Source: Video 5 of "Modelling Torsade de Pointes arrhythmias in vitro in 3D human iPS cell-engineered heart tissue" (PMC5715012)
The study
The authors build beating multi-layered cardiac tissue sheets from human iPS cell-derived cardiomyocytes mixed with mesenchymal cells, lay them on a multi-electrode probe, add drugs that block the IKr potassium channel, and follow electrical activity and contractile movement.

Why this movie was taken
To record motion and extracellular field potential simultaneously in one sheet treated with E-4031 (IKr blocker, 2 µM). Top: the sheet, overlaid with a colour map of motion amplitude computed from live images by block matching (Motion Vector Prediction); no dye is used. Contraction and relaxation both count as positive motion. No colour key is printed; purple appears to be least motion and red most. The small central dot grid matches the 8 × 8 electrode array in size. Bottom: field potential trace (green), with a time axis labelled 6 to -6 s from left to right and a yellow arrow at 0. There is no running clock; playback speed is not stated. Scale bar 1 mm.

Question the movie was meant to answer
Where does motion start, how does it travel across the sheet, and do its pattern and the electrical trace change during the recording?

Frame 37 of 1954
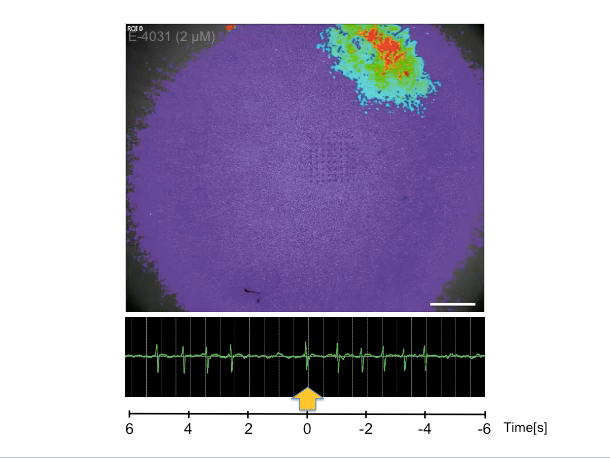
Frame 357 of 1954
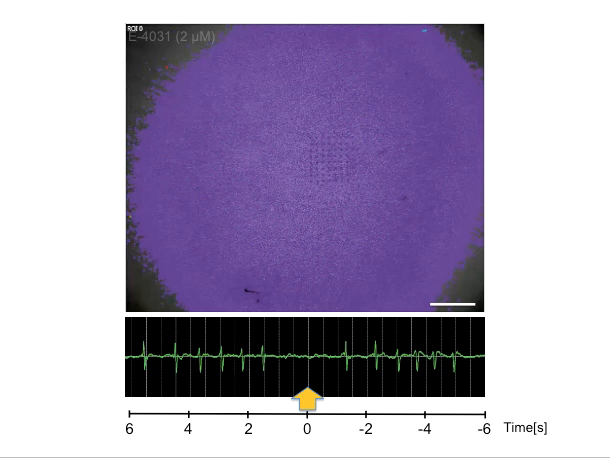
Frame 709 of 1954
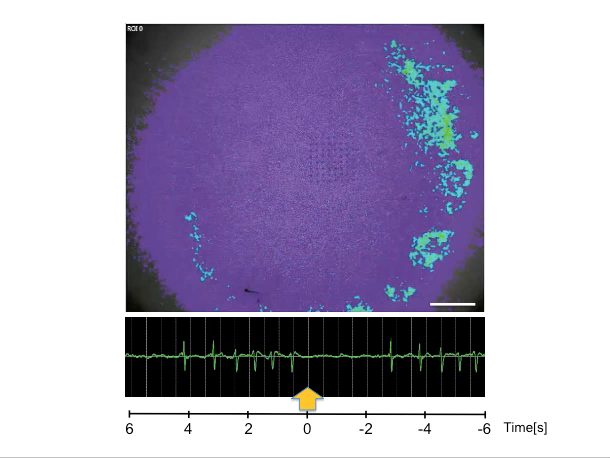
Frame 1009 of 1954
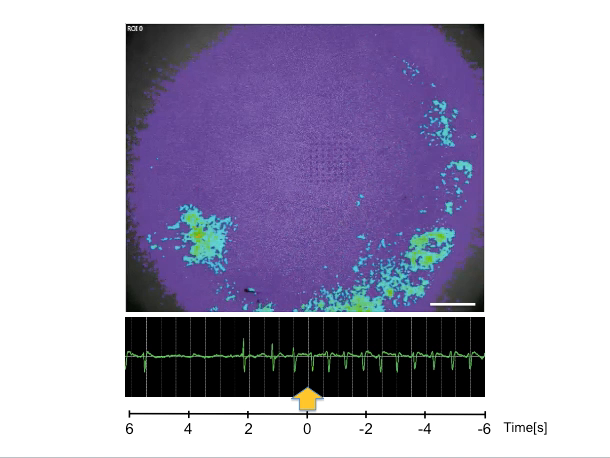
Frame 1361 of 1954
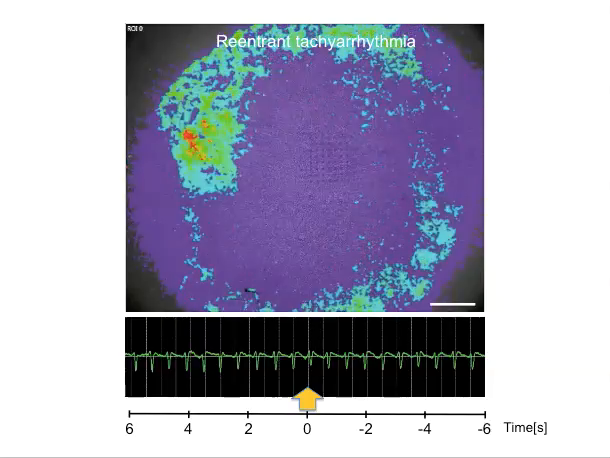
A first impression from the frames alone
Flank's lead over the rim grows beat by beat until the flank's wave captures the rim. Seen: in run two the flank goes from contracting with the rim to leading it by about 12 frames. In run three the lead grows from about 4 to over 24 frames, and by about frame 1133 the flank's front runs straight on into the rim. Inference: two sources with slightly different periods would give a steadily growing lead that saturates at the travel time along the lower path once the rim is captured. A hidden circuit with changing delay would instead give a lead that follows recovery of the hidden arm. The shape of this curve could help separate a second focus from concealed re-entry. Run two stopped with the same drift under way, so the drift is not sufficient by itself.

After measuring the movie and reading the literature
Faster left-flank beats overtake the rim before re-entry
In one of three bursts in one drug-treated human heart-cell sheet, the left side beat about 15% faster than the upper rim for five intervals, so its lead grew almost steadily until its wave ran on into the rim and a circulating rhythm began; why the left side was faster is not known.

The cause of the timing change cannot be tested here: there is no voltage map of the motionless sector, no intervention and no second sheet with this phase. What follows rests on one burst of three in one sheet.

The sheet beats in three bursts separated by pauses. Each begins with one contraction spreading from the upper-right rim over the whole sheet. From the second beat the upper-left sector scarcely moves, and activity is seen at the rim, down the right side, along the bottom and on the left flank.

In the third burst the left flank first lags the rim by 8 frames, draws level around beats 3-4, then gains about 6.2 frames per beat. It does so because it repeats every 35 frames and the rim every 41. The bottom edge has the same slope, and its lead later levels at 15.1 +/- 1.5 frames. Over beats 3-8 the central field potential, read independently of motion colours, adds up to 176 frames, against 175 for the flank and 205 for the rim. The rim precedes the right flank through beat 6, ties at beat 7 and follows from beat 8, when the first full loop appears.

Several measurements do not fit a simple capture story. The flank's own lead overshoots to 30, drops to 19 and returns to 26. The rim does not quicken until beat 9. The flank slows after the loop closes. The beat 2-3 electrical interval matches the bottom, not the flank.

The claim about burst two fails: its lead reaches 8-11 frames and then levels or falls. Burst one does not drift after beat three. Both stop after six beats at both sites.

Two independent sources do not readily explain near-fixed late leads and simultaneous stopping; coupled sources could. A concealed circuit through the quiet sector fits nearly as well: the rim-to-next-flank delay shrinks toward re-entrant values, the flank's exit climbs toward that sector, and the sector moves again as the loop closes. Because that delay is simply rim interval minus lead, the proposed curve-shape test cannot separate them.

The source already says waves from different origins interfere to induce re-entry, and its authors told reviewers that resolution may be insufficient to see the detail. Regional acceleration before re-entry and phase-shifting double rhythms are known. Five other movies, viewed by eye, show no comparable drift phase. What is added is timing for one case of a known kind.

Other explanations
1) Concealed re-entry through the motionless upper-left sector (about 40%). FOR: rim-to-next-left delay falls 64, 43, 39, 29, 26, 20, 12, 5 frames, close to the 10-16 of established re-entry (calculated); the left exit climbs toward the sector; the sector moves again as the circuit closes; shared stopping. AGAINST: the delay must shrink by a near-constant 6 frames per beat to imitate a regular left rhythm; the 5-frame value undershoots later delays. Since delay equals rim interval minus lead, the finder's curve-shape test cannot separate this from two sources.
2) Prolonged depolarisation of that sector with afterdepolarisation triggers at its edges (a form of the focus reading, not given a separate share). FOR: IKr block; the sector moves only on beat 1. AGAINST: no late relaxation or lasting displacement was found, but the displacement part is uninformative. No voltage data.
3) One hidden source with growing delay to the rim (about 10%). FOR: 1:1 beats. AGAINST: steady rim interval; rim leads its neighbours until beat 6.
4) Display artefact (about 5%). AGAINST: several boxes and thresholds agree; EFP intervals agree independently.

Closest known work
Nearest: PMC5715012 (source, opened): same movie; already states different origins interfering to induce re-entry. Left as new: only the timing numbers (35 versus 41 frames, +6 frames/beat, tie at beat 7) and the fact that the two earlier runs did not keep drifting.
PMC13710728 (opened, passages): human iPS engineered tissue with E-4031 plus low K/Mg; regions of raised frequency, EADs, wavebreak, transient rotors. Same: regional rate difference before re-entry under IKr block. Differs: voltage/calcium mapping of paced tissue; no two-site lead curve in the passages read.
PMC12900431 (opened, passages): parasystole and phase resetting in hiPSC-CM spheroids. Same: two rhythms with shifting phase and locking. Differs: no sheet re-entry in the passages read. It cites Antzelevitch et al. 1983 (parasystole, re-entry and tachycardia across inexcitable segments), not opened.
PMC4452796 (opened, passages): rat monolayers with ectopic sites and spontaneous re-entry; no drift to capture in the passages read.

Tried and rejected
Linear drift in all runs: rejected, 1 of 3. Run 2 interrupted mid-drift: rejected. Irregular jumps: rejected for run 3 box onsets, though the earliest-pixel estimate is jumpier. Repeated frames as cause: rejected. Late relaxation or lasting contraction in the quiescent sector: not found; the same motion measure detects beat 1 there, but registration saw almost no shift even in active areas, so that null says nothing. First scroll estimates mixed whole display steps and first peak detection was contaminated by the arrow; both redone. Not run: onset measurement on other movies, a significance test on the five intervals. Searches: checks.

